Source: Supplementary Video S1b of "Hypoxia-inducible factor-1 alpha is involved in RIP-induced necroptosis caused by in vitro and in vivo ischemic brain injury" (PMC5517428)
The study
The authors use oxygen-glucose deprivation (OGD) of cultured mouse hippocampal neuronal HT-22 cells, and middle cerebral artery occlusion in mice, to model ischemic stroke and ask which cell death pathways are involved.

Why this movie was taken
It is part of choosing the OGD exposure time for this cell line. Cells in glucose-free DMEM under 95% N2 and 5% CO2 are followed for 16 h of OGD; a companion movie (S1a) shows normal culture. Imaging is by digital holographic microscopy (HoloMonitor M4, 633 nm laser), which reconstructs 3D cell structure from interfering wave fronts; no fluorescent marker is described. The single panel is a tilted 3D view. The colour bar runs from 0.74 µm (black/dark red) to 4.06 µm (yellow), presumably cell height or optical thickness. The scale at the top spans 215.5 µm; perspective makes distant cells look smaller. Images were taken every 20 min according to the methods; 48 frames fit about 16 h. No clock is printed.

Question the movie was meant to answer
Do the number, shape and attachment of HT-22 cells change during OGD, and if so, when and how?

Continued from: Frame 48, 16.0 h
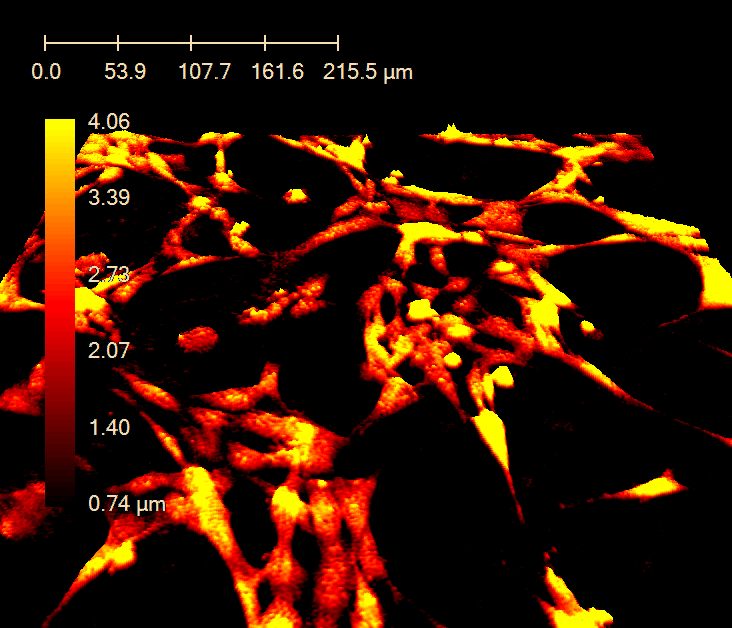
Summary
HT-22 cells hold their spread shape through integrin adhesions working against actomyosin tension, which costs ATP. OGD removes both glucose and oxygen, so its effect should depend on how long reserves support traction, protrusion and division. From 0.3 to 2.0 h the cells spread, elongated and joined into strands, so stored fuel and residual oxygen probably sustained them. Two clear divisions followed: rounding, two lobes and re-spreading at 2.7–4.1 h and at 4.4–5.1 h. Further probable divisions ran until about 10–11 h. Possible injury was patchy: a cell end that became a knobbly cap with fragments at 4.8–5.1 h, and a thick cell that contracted from 5.4 h without dividing. Neither proved fatal: the capped cell persisted and later retracted abruptly at 9.2 h, and the thick cell probably flattened by 11.2 h. From 11.2 to 13.3 h contraction outpaced protrusion and links began to part. Some cells re-extended by 15.3 h, so this was partly reversible. At 16.0 h the cells remained anchored in taut strands, with more broken links, wider gaps and some lumpy bodies.

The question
The movie answers largely for shape and attachment. Cells spread and form strands by about 2 h, then many narrow, thicken or retract, most evidently after 11.2 h. Attachment weakens locally: a taut process parts by 12.9 h, a bridging process by 13.6 h, and a tail between two cells from 15.0 h. There is no mass detachment. Number cannot be counted reliably because of overlap, drift and cells below the display threshold, but cover can be compared. Above one height cut-off, cells cover about 35% of the view at the start, 38% at 2.0 h and 29% at 16.0 h. In control S1a, cover rises from about 26% to 57% over the same number of frames as the culture crowds. OGD is therefore associated with failure to expand plus modest loss of cover, although starting densities, fields and perhaps media components other than glucose differ. Rounded cells are at least as common in the control, so roundness alone does not mark OGD injury. Contraction, migration out of view or death could each lower cover, and no death is proven. The best exposure time still needs viability assays.

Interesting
First, division continued for hours without glucose or oxygen supply, yet no clear cleavage appeared after 11.2 h, while the control kept filling its field and still showed paired round cells late on. Already committed cells may have finished while energy stress, perhaps through AMPK, blocked new entry. I am confident of the early divisions and of the growth difference, less so of the exact stop. Counting mitoses with FUCCI reporters and an ATP sensor would test it.

Second, cells gathered into taut strands around smooth gaps, as a contractile network pulling on fewer anchors would do. The control instead fills its gaps with cells. The early strands, present by 1.7 h, may be normal spreading; the late loss of links is the better candidate for an OGD effect. Traction-force microscopy, myosin inhibition and a membrane dye showing the thinnest cytoplasm would test it.

Third, contraction was not a reliable sign of death. The front-left cell, probably the same one seen round at 6.5 h, re-spread by 15.3 h, and the stalled thick cell became a low oval patch, probably the nucleus of a very flat cell. One small ball under the central strand, by contrast, stayed round from about 1.7 h to at least 6.5 h. In the post-OGD reoxygenation movie S2b, many thick, rounded cells also give way to flat ones, which fits reversible rounding, though its cells are not those followed here. Confidence is moderate because phase errors blur thick cells. Tracking with propidium iodide, annexin V and a chromatin label, then reoxygenation, would separate these fates.

